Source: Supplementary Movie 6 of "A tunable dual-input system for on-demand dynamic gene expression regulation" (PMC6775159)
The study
The authors combine doxycycline-inducible transcription (Tet-On 3G) with a destabilising domain (DD) that marks the fused protein for degradation unless trimethoprim (TMP) is present, and test computer-run feedback control of protein level in mammalian cells.

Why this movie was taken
It tests control through transcription alone. Mouse embryonic stem cells (EF1a-rtTA_TRE3G-DDmCherry) in a microfluidic chip were pre-treated with doxycycline and never received TMP. After 120 min of calibration in continuous doxycycline (negative times), a relay controller gives doxycycline (1000 ng/mL) when measured fluorescence is below the reference and plain medium when above. Top left: transmitted-light view of the cells (apparently phase contrast). Top right: DDmCherry fluorescence, with clock. Middle graph: measured fluorescence (red), normalised to the calibration average, and the target reference (blue), set in steps between 50 and 70% of it. Bottom graph: doxycycline input (1 on, 0 off). One frame per 60 min, -120 to 1320 min. No scale bar.

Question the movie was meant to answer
How does DDmCherry fluorescence behave relative to a changing reference when doxycycline is the only control input?

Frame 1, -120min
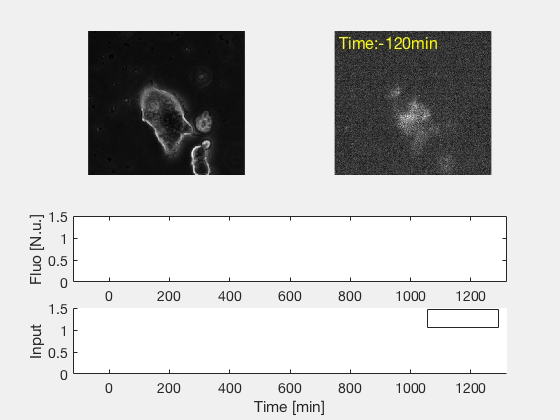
These mouse embryonic stem cells make rtTA continuously from the EF1a promoter, but rtTA binds TRE3G and drives DDmCherry transcription only when it carries doxycycline. Transcription is one of two points that set the protein level. The other is the destabilising domain, which without TMP stays poorly folded and sends most of the fusion protein to the proteasome. With TMP never supplied, the cells should hold a small, rapidly replaced pool of DDmCherry, balanced between synthesis and loss. The experiment asks whether switching synthesis alone can steer that pool. Doxycycline withdrawal does not act instantly: bound drug must leave, existing mRNA must decay and mCherry must still mature, so delays are likely.

The cells are now at the start of calibration, induced by doxycycline, with no trace plotted yet. They form a compact, adherent colony with closely joined cells and a smooth, phase-bright border, beside a smaller cluster and a rounded, granular cell that may be loosely attached or dying. DDmCherry is detectable but only modestly above a noisy background, as expected if degradation holds it low. It is strongest in the colony's centre and weaker toward its ends, except for a separate bright spot at one tip, probably one or a few high expressers. The pattern probably reflects both cell-to-cell differences in expression and greater thickness in the middle. The smaller cluster gives only a faint signal.

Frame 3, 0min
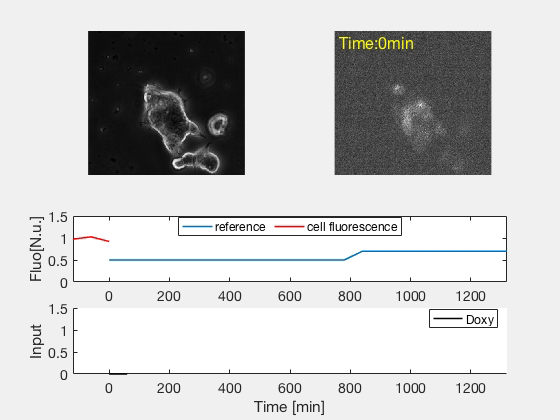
The induced cells hold DDmCherry near a steady level through calibration. The normalised signal moves from about 0.98 to 1.03 and then 0.94, with no sustained trend, so synthesis from TRE3G roughly balances proteasomal loss plus dilution by growth. The final dip is too small to call a decline and precedes any effect of withdrawal. With the target now at 0.5 and the cells well above it, the relay switches doxycycline off; how fast the signal falls will show the combined delay of drug loss, mRNA decay and protein clearance.

The colony stays cohesive but remodels its edge, drawing out corners and fine protrusions, while the smaller cluster moves and elongates beneath it. These motile, attached cells look healthy; the separate rounded cell still has not spread. The bright DDmCherry spot persists at the colony's tip in every calibration frame, so it marks a stable difference between cells rather than a noise flicker.

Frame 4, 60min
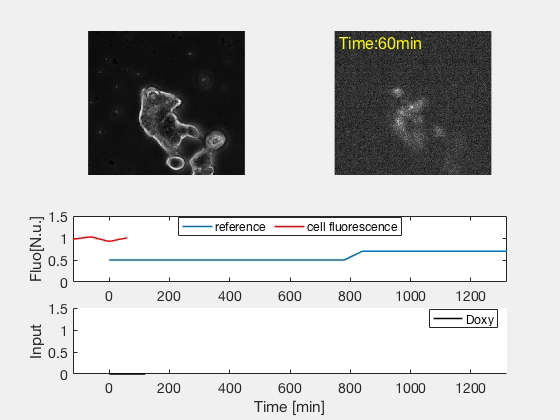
Doxycycline has now been absent for an hour, yet the cells' DDmCherry pool has not fallen: the normalised signal is about 1.0, up from 0.94, within the calibration scatter. Since the relay stays off, this is a delay in the cells' response. Probably rtTA retains some doxycycline, and existing mRNA and immature mCherry keep supplying fluorescent protein. If DD-driven turnover is fast, as the domain is designed to make it, residual synthesis must be sustaining the pool; slower clearance than expected would look the same so far.

The colony keeps remodelling, with one flank drawn inward and a lobe extended beside it. DDmCherry at that lobe's tip is now set apart from the main body, as the cell or cells carrying it move outward with the lobe. The persistent bright spot now overlaps a rounded cell at the colony's opposite tip, but in the calibration frames a rounded cell lay about one cell diameter deeper than the spot, so the overlap may be chance and rounding need not be its cause. A rounded end of the smaller cluster appears to have separated and now touches the colony, while the loose rounded cell has reached the remaining cluster.

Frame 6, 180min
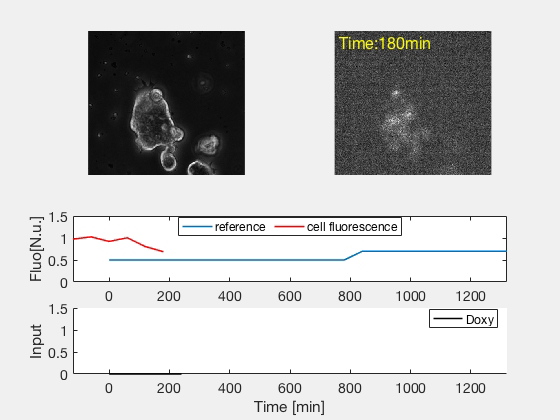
The cells' DDmCherry pool is now shrinking: after the first hour's lag, the normalised signal falls from about 1.0 to 0.8 and then 0.7, beyond the calibration scatter. Doxycycline stays off because the cells are still above the 0.5 target. Synthesis from TRE3G has probably dropped as rtTA loses drug and DDmCherry mRNA decays, letting proteasomal removal outrun supply. Growth dilution alone would probably take only about a tenth in two hours. The decline corresponds to an apparent half-life near 4 h, but residual translation and maturation would hide a faster protein turnover, and changes in colony thickness could also affect the reading.

The bright spot at the tip is still visible but dims along with the rest of the colony, losing at least as large a share of its signal. Loss is therefore not confined to the dimmer cells, and the spot behaves like a high expresser responding to withdrawal. A rounded cell lies clear of the spot at 120 min and beside it at 180 min, so the signal is probably not in that cell.

The colony's margin broke into a row of rounded blebs or cells at 120 min, then became smooth again as the colony compacted into an oval. Its lobe retracted to a rounded bump, while the rounded cell below remains tethered. The granular cell no longer touches the smaller cluster, so that contact was brief.

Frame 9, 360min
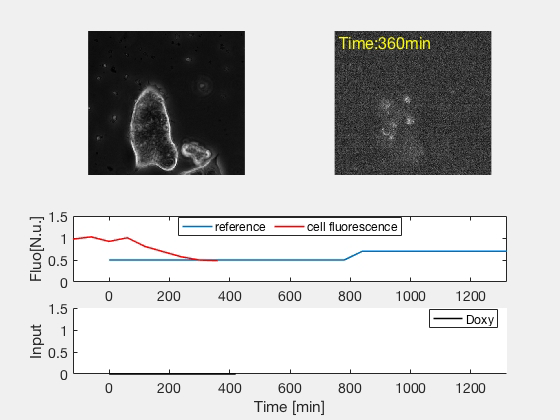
The cells' DDmCherry pool has shrunk by half and its fall is slowing: the normalised signal drops from 0.7 to about 0.57 and 0.50, then only slightly, to about 0.48. Doxycycline still reads off although the signal is just below target, probably because the relay tolerates a small margin around it, so renewed induction cannot explain the slowing. Leaky TRE3G transcription, residual drug or autofluorescence could be setting a baseline, but one small step is too little to call a floor. If there were a floor this high, the decline above it would be much faster than the apparent 4 h half-life. The diffuse colony signal has faded, leaving a few brighter spots, which may be cells that retain more DDmCherry or are autofluorescent.

The colony elongates and absorbs its neighbours: the side bump merges first, then the tethered rounded cell docks and becomes a basal lobe. The granular body, earlier suspected to be dying, elongates, changes shape and approaches the smaller cluster, which is spreading pointed protrusions. Its shape changes leave open whether it is alive, since it has not spread like the attached cells.

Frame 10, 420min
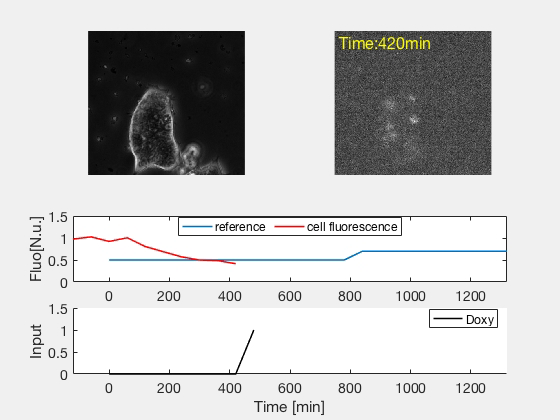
The cells' DDmCherry pool is still shrinking: the normalised signal drops from about 0.48 to 0.42, so the slow hour before was a pause and any baseline from leaky TRE3G or autofluorescence must lie lower. That is consistent with a slow loss, with an apparent half-life around 4–5 h if no floor is subtracted. Softer focus may account for part of the drop. With the pool clearly below target, the relay now orders doxycycline. The cells should lag again while drug reaches rtTA, mRNA accumulates and mCherry matures, so some further undershoot is possible.

Signal remains concentrated in a few places. The brightest spot coincides with phase-bright, granular material at the colony's flank, which favours a rounded, stressed or autofluorescent cell there over uniformly retained DDmCherry. The colony's basal lobe has flattened into a broad, two-cornered base. The granular body now bridges it and the smaller cluster, but has already broken up into several small rounded pieces.

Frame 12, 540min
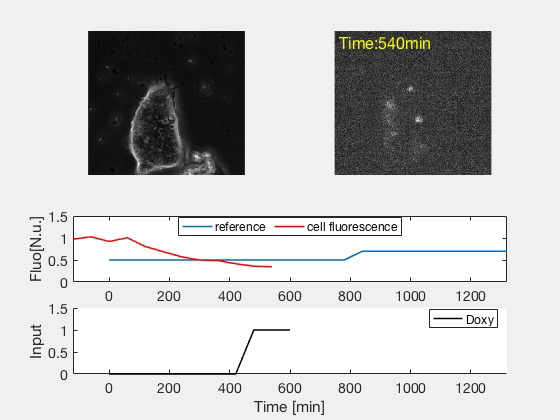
The cells' DDmCherry pool is undershooting the target but has nearly stopped shrinking. The normalised signal drops from 0.42 to about 0.36 in the first hour, then barely changes, reaching about 0.34, although the relay has kept ordering doxycycline. This is the lag expected when rtTA must be reloaded, mRNA rebuilt and mCherry matured before new fluorescence appears. Renewed synthesis is probably beginning to match proteasomal loss, but a baseline of leak or autofluorescence could slow the decline too; only a rise will separate these, since an earlier pause proved temporary.

No colony-wide recovery is visible. Faint signal persists along one flank, while the compact bright spots at the opposite flank and near the apex remain. The flank spot has not dimmed at all while the diffuse signal fell by roughly a quarter, so it could hold up the average without reporting TRE3G activity.

The colony's apex extends fine, spiky processes, probably filopodia. The granular body, now a clump of small rounded pieces, draws away from the base, so the bridge was transient; blebbing or death seems the likelier reading of it.

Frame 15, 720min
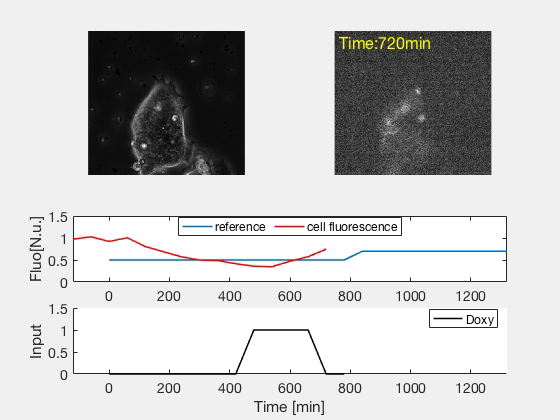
The cells have rebuilt their DDmCherry pool and overshot the target, so the halt near 0.34 was a turning point. Between two and three hours after doxycycline was ordered the normalised signal turned upward, and it climbs to about 0.48, 0.57 and then 0.75. Reloaded rtTA is probably driving TRE3G again; the delay probably reflects drug uptake and mRNA accumulation more than mCherry maturation, which in other cells takes minutes to several tens of minutes (PMC5802385). Without TMP, renewed synthesis still outpaces degradation. The controller ordered doxycycline off after the signal crossed 0.5, yet the pool kept rising, as expected if retained drug, existing mRNA and immature protein carry production onward.

Diffuse DDmCherry returns across the colony, most strongly along one flank, and more than doubles on both sides. The compact spot on the opposite flank stays about as bright as before, so the recovery is not due to it, and it probably reports autofluorescence or a stressed cell rather than TRE3G. It coincides with a rounded, phase-bright cell. A second bright spot also matches a rounded cell, but another rounded cell near the base has no matching spot; rounding alone therefore does not produce the signal. These cells could be dividing or dying. The colony stays cohesive, and the granular clump approaches its basal corner again.

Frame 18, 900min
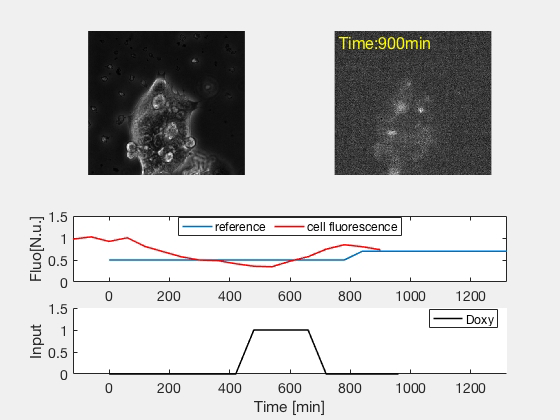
The cells' DDmCherry pool has peaked and is shrinking again, so carry-over from the last doxycycline pulse is running out. The normalised signal rises from 0.75 to about 0.85 at 780 min, an hour or two after doxycycline went off, then eases to 0.80 and 0.74. This lag resembles the first withdrawal, and proteasomal loss plus dilution probably now exceed the remaining synthesis. The early fall looks gentler than the first, perhaps because mRNA and retained drug are still feeding production. The target has meanwhile stepped up to 0.7, so the cells approach it from above, by decay rather than new induction; another undershoot is likely.

More rounded, phase-bright cells now sit on and around the colony, including a doublet at one flank, while one shoulder draws out a point. They could be dividing, blebbing or detaching. One lies near a bright DDmCherry spot, but the doublet and the large central one overlap only faint signal, so rounding still does not predict brightness.

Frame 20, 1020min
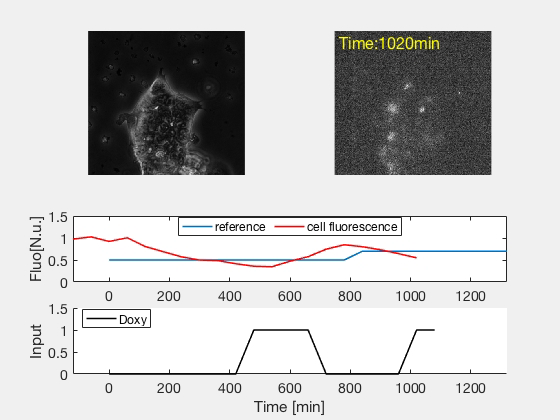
The cells' DDmCherry pool has fallen through the new 0.7 target, from about 0.73 to 0.65 and then 0.56. The loss has grown from roughly 6% per hour just after the peak to nearly 14%, close to the first withdrawal's pace. This supports carry-over being the cause of the gentle start: as retained drug and mRNA run down, degradation and dilution meet less resistance. The relay has ordered doxycycline again, but the cells are still falling, probably because rtTA reloading, mRNA accumulation and mCherry maturation again take time.

The colony's diffuse signal has faded, leaving discrete spots along one flank, near the apex and at the opposite shoulder, so expression or clearance probably differs between cells. Most rounded, phase-bright cells on its surface are no longer distinct, although a focus shift could hide them. They may have flattened back after division or washed away. One flank has extended a pointed outgrowth, so the colony is still actively remodelling.

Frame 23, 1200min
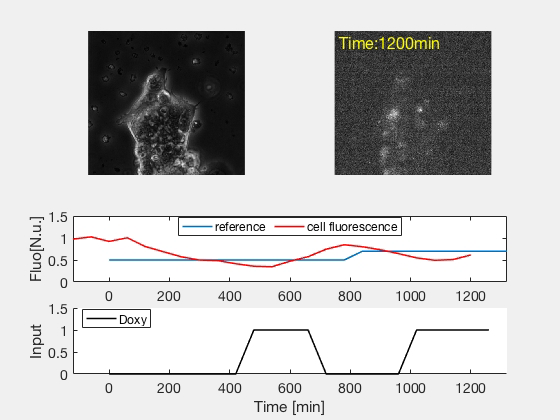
The cells have turned their DDmCherry pool upward for a second time, again only after a delay. After doxycycline returned, the normalised signal fell from 0.56 to about 0.50, stayed near 0.51 for an hour, then rose to about 0.61. The flat stretch is probably where renewed synthesis just matched degradation and dilution. Clear recovery began three to four hours after the order, against two to three in the first pulse, a difference at the limit of hourly sampling. The repeated undershoot supports a lag within the induction pathway rather than a one-off disturbance. The pool is still below 0.7, so doxycycline stays on and another overshoot is likely.

Recovery remains patchy: spots persist along one flank, while a faint patch at the opposite shoulder has become more distinct. The compact spot near that shoulder is hardly changed, again unlike the colony as a whole. The colony's apex rounds up, flattens back toward a point, then extends as a knob above a thin, stretched margin, and a bright rounded cell appears at its base. The main body keeps about the same area and width, so a change in its spread gives no reason to doubt the measured rise.

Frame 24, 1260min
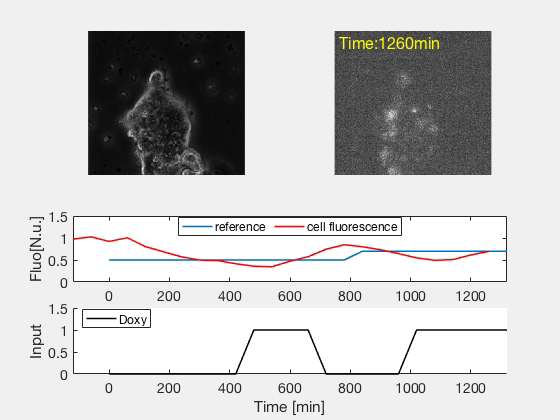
The cells have rebuilt their DDmCherry pool to the 0.7 target: the normalised signal rises from about 0.61 to 0.70, nearly as fast as in the previous hour. Sustained synthesis from TRE3G probably still outpaces proteasomal loss and dilution. The relay keeps doxycycline on because the signal has only just reached threshold, so the cells are still being induced on arrival. Retained drug, mRNA and immature mCherry should push the pool past target, as in the first pulse, but that overshoot is not yet visible.

DDmCherry now shows as broader patches along one flank and at the opposite shoulder, favouring renewed expression in several cells over a few persistent spots. The fluorescence background is also lighter, so the plotted trace is safer than apparent brightness.

The colony fully retracts one pointed shoulder and its stretched margin and shortens the other point to a blunt corner, leaving a smoother outline. Its apical knob rounds into a ball on a narrow neck and carries a clearer DDmCherry patch; rounding may concentrate signal there, but the rounded mass at the basal corner, probably the granular clump now attached to the colony, shows little.

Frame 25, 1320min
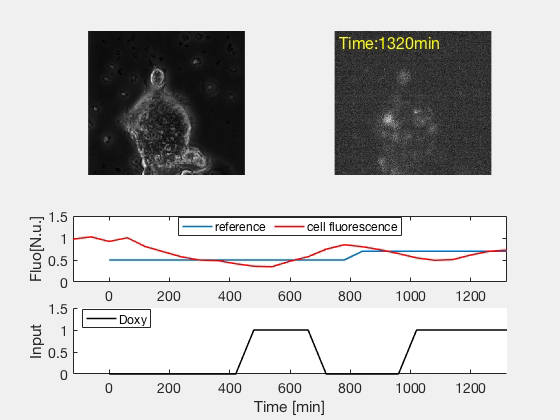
The cells have carried their DDmCherry pool just past the 0.7 target, and its growth appears to be slowing: the normalised signal gains only about 0.03, to 0.73, against roughly 0.1 in each of the previous two hours. Doxycycline still reads on, so withdrawal cannot explain this. Proteasomal loss and dilution may be catching up with synthesis, but one hourly step could be noise, and the colony's own fluorescence does not clearly stop rising. The pulse as a whole is better evidence of weaker induction: in the four hours after its low point the pool gained about 0.23 with doxycycline on throughout, against about 0.5 after the first low, when doxycycline was withdrawn halfway. The large overshoot I predicted is not seen before the movie ends.

DDmCherry stays patchy. One flank patch is now the brightest feature in the colony and has strengthened through the recovery, so it reports renewed expression, and the apical ball still carries a distinct patch. That ball becomes oval above a narrow neck, while one shoulder draws out a point again.

Overall, transcriptional control alone moves the pool both ways, but hours of lag make it swing around the target rather than settle on it.

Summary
In these mouse embryonic stem cells, rtTA carrying doxycycline drives DDmCherry transcription from TRE3G. The destabilising domain, without TMP, should send most of the protein for degradation, so the pool reflects synthesis against loss and growth dilution. During calibration (-120 to 0 min) the pool held near 1.0. After doxycycline was withdrawn at 0 min it stayed high for an hour, then fell, reaching the 0.5 target near 300 min and about 0.34 at 540 min. Doxycycline, ordered at 420 min, produced a clear rise by 600 min. The pool kept rising after doxycycline was switched off at 660 min, peaking near 0.85 at 780 min. With the target raised to 0.7, it fell through it near 930 min to about 0.50 at 1080 min, then recovered to about 0.73 at 1320 min under doxycycline ordered at 960 min. Retained drug and mRNA lifetime probably cause most of these lags; mCherry maturation, minutes to tens of minutes in other cells (PMC5802385), can add only part. The colony stayed cohesive but constantly reshaped its edge.

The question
With doxycycline as the only input, the cells' DDmCherry level follows the reference loosely, swinging around it with lags of one to four hours. It undershoots 0.5 (420–540 min), overshoots it to 0.85 (660–780 min), then undershoots 0.7 (960–1200 min) before returning to it (1260–1320 min). The movie answers clearly that transcription alone can move the level both ways, but imprecisely. It answers only partly on long-term control: there is one colony, one reference step and hourly sampling, and the movie ends just after the second crossing, so neither settling nor another overshoot is shown. It has no TMP comparison of its own; in the companion movie with both inputs and the same reference (Supplementary Movie 5), the level reached 0.5 within three hours and then stayed roughly between 0.45 and 0.6 until the step.

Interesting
1. DDmCherry declines slowly for a destabilised protein, with an apparent half-life of about 4–5 h without baseline subtraction. In the companion dual-input movie, where TMP is withdrawn too, it halves in about 2.5 h, so clearance can be faster than this. Continuing synthesis after doxycycline withdrawal is therefore a likely cause, with autofluorescence or a different colony as alternatives. The slow decline is fairly certain; its cause is not. Blocking translation with cycloheximide, with and without a proteasome inhibitor, and imaging uninduced and parental cells would separate these.

2. The second induction is weaker: the pool gained about 0.23 in four hours with doxycycline on throughout, against about 0.5 after the first low. In the other doxycycline-only movie (Supplementary Movie 4, constant 0.5 target), the second pulse also raised the level later than the first, by about six hours against two. Partial TRE3G silencing, stress or focus drift could be responsible. Confidence is moderate that it is weaker and low on why. Longer constant doxycycline, with mRNA counts and a constitutive reference fluorophore, would test it.

3. Not every bright spot reports the promoter. From 360 min a compact spot at one flank, matching a rounded, phase-bright body when first clearly seen, keeps nearly the same brightness while the rest of the colony falls, rises, falls and rises again. A patch on the opposite flank instead strengthens with the second induction. The contrast is fairly certain; that the steady spot is autofluorescent or a dying cell is a guess. Imaging a second emission band, a death marker and single-cell tracking would tell.

